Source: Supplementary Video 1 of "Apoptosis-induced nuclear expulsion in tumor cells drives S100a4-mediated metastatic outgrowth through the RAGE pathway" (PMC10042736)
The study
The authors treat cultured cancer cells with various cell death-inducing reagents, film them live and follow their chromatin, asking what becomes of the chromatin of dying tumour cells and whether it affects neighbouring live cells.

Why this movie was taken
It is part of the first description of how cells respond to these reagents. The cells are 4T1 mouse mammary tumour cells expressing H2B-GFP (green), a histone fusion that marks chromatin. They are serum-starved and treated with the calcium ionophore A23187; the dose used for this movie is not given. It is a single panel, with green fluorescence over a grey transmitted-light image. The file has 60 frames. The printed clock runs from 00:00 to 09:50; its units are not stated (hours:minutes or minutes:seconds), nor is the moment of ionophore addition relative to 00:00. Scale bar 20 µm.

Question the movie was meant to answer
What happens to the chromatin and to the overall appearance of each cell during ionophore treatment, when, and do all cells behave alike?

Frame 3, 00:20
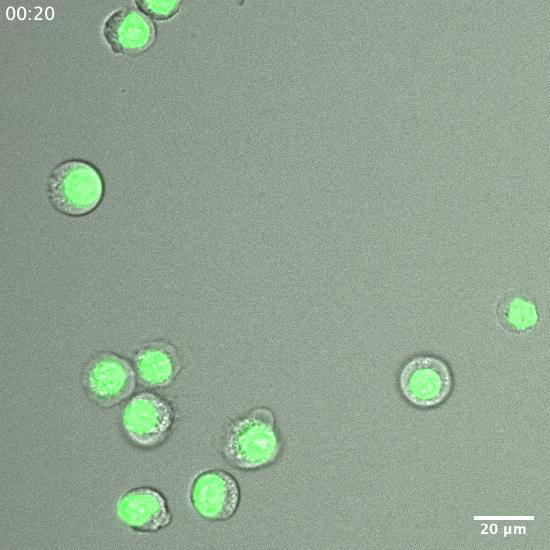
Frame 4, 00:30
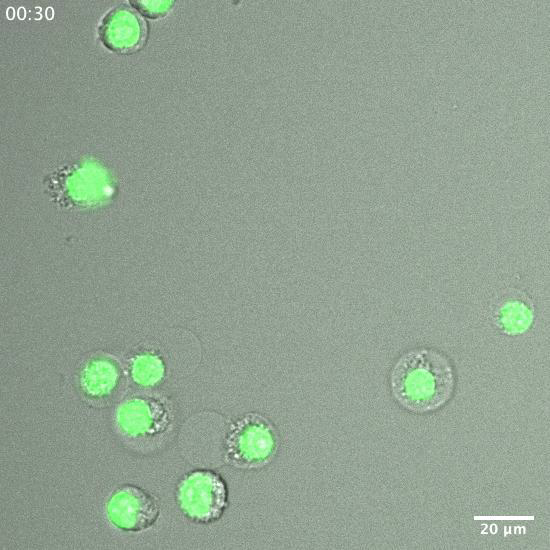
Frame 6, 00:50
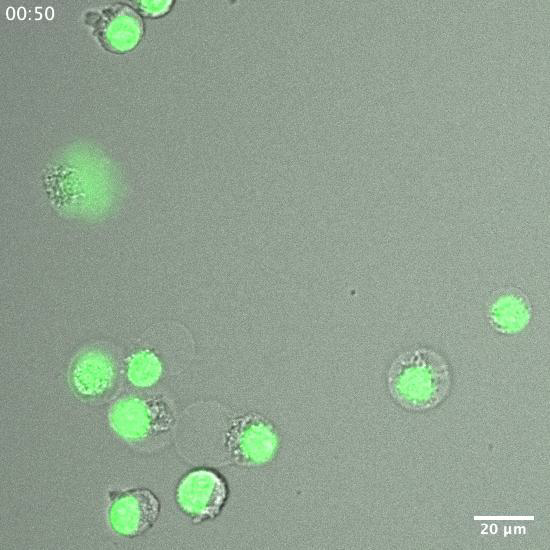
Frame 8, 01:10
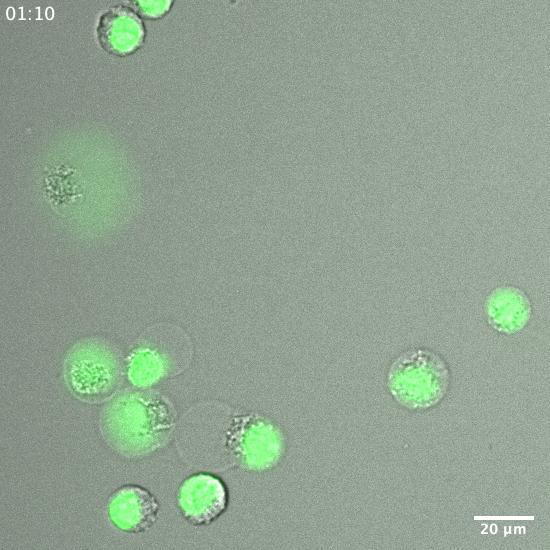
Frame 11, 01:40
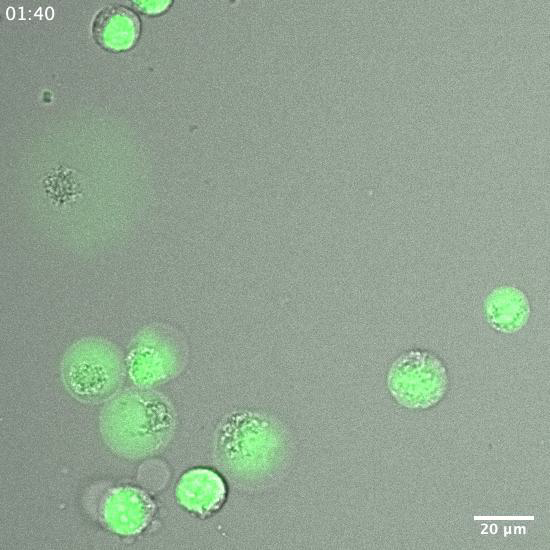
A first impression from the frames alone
The released cloud widens with roughly diffusive scaling, but far too slowly for free histone under either reading of the clock. Widths already noted for the cloud are about 17, 27, 36 and 45 µm at 00:30, 00:50, 01:10 and 01:40. Their squares rise almost linearly, by about 22 to 28 µm² per clock unit. Squared half-width divided by 4 to 6 gives an effective coefficient near 1 to 1.5 µm² per unit. That is about 0.02 µm²/s if the clock is hours:minutes and about 1 to 1.5 µm²/s if minutes:seconds. A protein the size of H2B-GFP diffuses in water at tens of µm²/s (established). Under either unit the cloud therefore behaves like a swelling polymer gel or very large DNA, not shed histone. This helps with the DNA-or-histone question the notes leave open. Caveat: visible width depends on display threshold and focus.

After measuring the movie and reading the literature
Burst cell's chromatin spreads slowly, not like protein
When a dying tumour cell burst, its labelled chromatin spread over about two hours, far too slowly to be loose histone protein in open medium and in a way that resembles the chromatin swelling already measured in neutrophils, but only this one of three clouds became flat-topped as it spread.

What is untested comes first: no DNA dye, nuclease or FRAP accompanies these movies, so DNA attachment and the force behind spreading are inferred. The test that favours a cohesive body succeeded clearly in only one of three clouds.

Two of eleven cells in the field open into a cloud. In the first, the outline vanishes between 00:20 and 00:30 and H2B-GFP spreads beside a fixed granular remnant. The reader's numbers hold: squared diameter rises 22-29 µm² per clock unit over frames 4-11 by three edge definitions. Fig. 1a shows this field at 0, 3 and 9 h, so the unit is minutes and the nominal coefficient is 0.023-0.030 µm²/s. Loose protein would be essentially gone in one 10-minute frame. All three clouds measured last hours, so slowness is robust.

The scaling law is weaker. Linear growth fits cloud 1 nearly as well, and the exponent runs from 0.33 to 0.66. Green is clipped at both ends, so faint halos are hidden.

Shape separates swelling from diffusion, with mixed results. Cloud 1 flattens (exponent 2.7 to 6) with no membrane detectable in transmitted light. Cloud 2 spreads about four times more slowly, from 27.5 to 41.5 µm in 190 minutes; it stays non-Gaussian, but its edge broadens from 7 to 14 µm. The Raptinal cloud does not widen at half maximum, dims over about 15 hours, and its profile becomes peaked as its edge doubles in width. Cloud 1 also loses 25% of its signal over frames 6-11, and neighbours measured from frame 11 stay flat. Fragments coming off, or a minor shed fraction, are therefore possible.

I put a cohesive swelling chromatin mass at about 70%, large diffusing pieces or erosion at 20%, and bulk free histone at 2%. In fixed ionophore-era samples of the same paper, extracellular double-stranded DNA and citrullinated histone overlap, which supports chromatin but is not this cloud.

The paper plots chromatin expansion over hours with ionophore, but I found no scaling or free-histone test in the passages read. Neubert and colleagues made the same argument in neutrophils: area linear in time, 0.0108 µm²/s, entropic swelling, measured before rupture. What remains new is one post-rupture value in a tumour cell. Raw data, a DNA dye and many ruptures are needed.

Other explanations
1. Bulk signal is free histone or mononucleosomes in open medium: about 2%. Should vanish within one frame; did not in 3 of 3. A minor shed fraction is not excluded and could explain part of the signal loss.
2. Large, separately diffusing chromatin pieces, or gradual erosion of a mass: about 20%. For: edges broaden in 2 of 3 clouds, and the Raptinal cloud ends with a peaked profile. Against: cloud 1 becomes flatter and a Gaussian fits it badly.
3. Histone held by an invisible or torn membrane or by residual cytoplasm: about 6% for cloud 1 (no DIC ring), but plausible for part of cloud 2, where a membrane remnant is visible.
4. Display, focus or drift artefact producing the growth: about 2%. Three edge definitions agree; but artefacts do limit the exponent and the late stall.

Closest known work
PMC6138659 (Neubert 2018, opened passages), nearest. Same: chromatin area linear in time, A = 4Dt, D = 0.0108 µm²/s at 37 °C, compared with genome-sized DNA, attributed to entropic swelling; ionophore also used as a stimulus. Differs: human neutrophils, DNA dye, inside the cell before rupture (P2); the post-rupture phase was left out of their temperature-dependence analysis because its end cannot be determined. By the same formula cloud 1 here is 7-9 times larger. What is left as new: a post-rupture number in a tumour cell with H2B-GFP, from one clean event.
PMC10042736 (source, opened): expansion plotted, not this analysis.
PMC7132277 (Thiam 2020): not in the open collection.
PMC3463874 and PMC8933507: abstract openings only; chromatin unfolding by PAD4 and low-salt swelling of isolated nuclei; related mechanisms.

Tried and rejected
Minutes:seconds clock: rejected by Fig. 1a. Strict diffusion law for cloud 1: not separable from linear growth, Gaussian shape rejected there, also with a clip term at frames 10-16. General claim that clouds are flat-topped: dropped after the shape test in clouds 2 and Raptinal. My earlier statement that cell 2's half-height radius reached about 18 µm was wrong; it is 13.8 to 20.8 µm, so it is slower, not nearly static. Bleaching as sole cause of loss: neighbours flat over frames 11-20. First half-maximum pass locked onto top-edge cells from frame 7 and was discarded; T8 and frames 25-35 of a check discarded for background contamination. Cell 2 opens at the same frame as a stage shift of up to 26 px, so its opening may be mechanical.

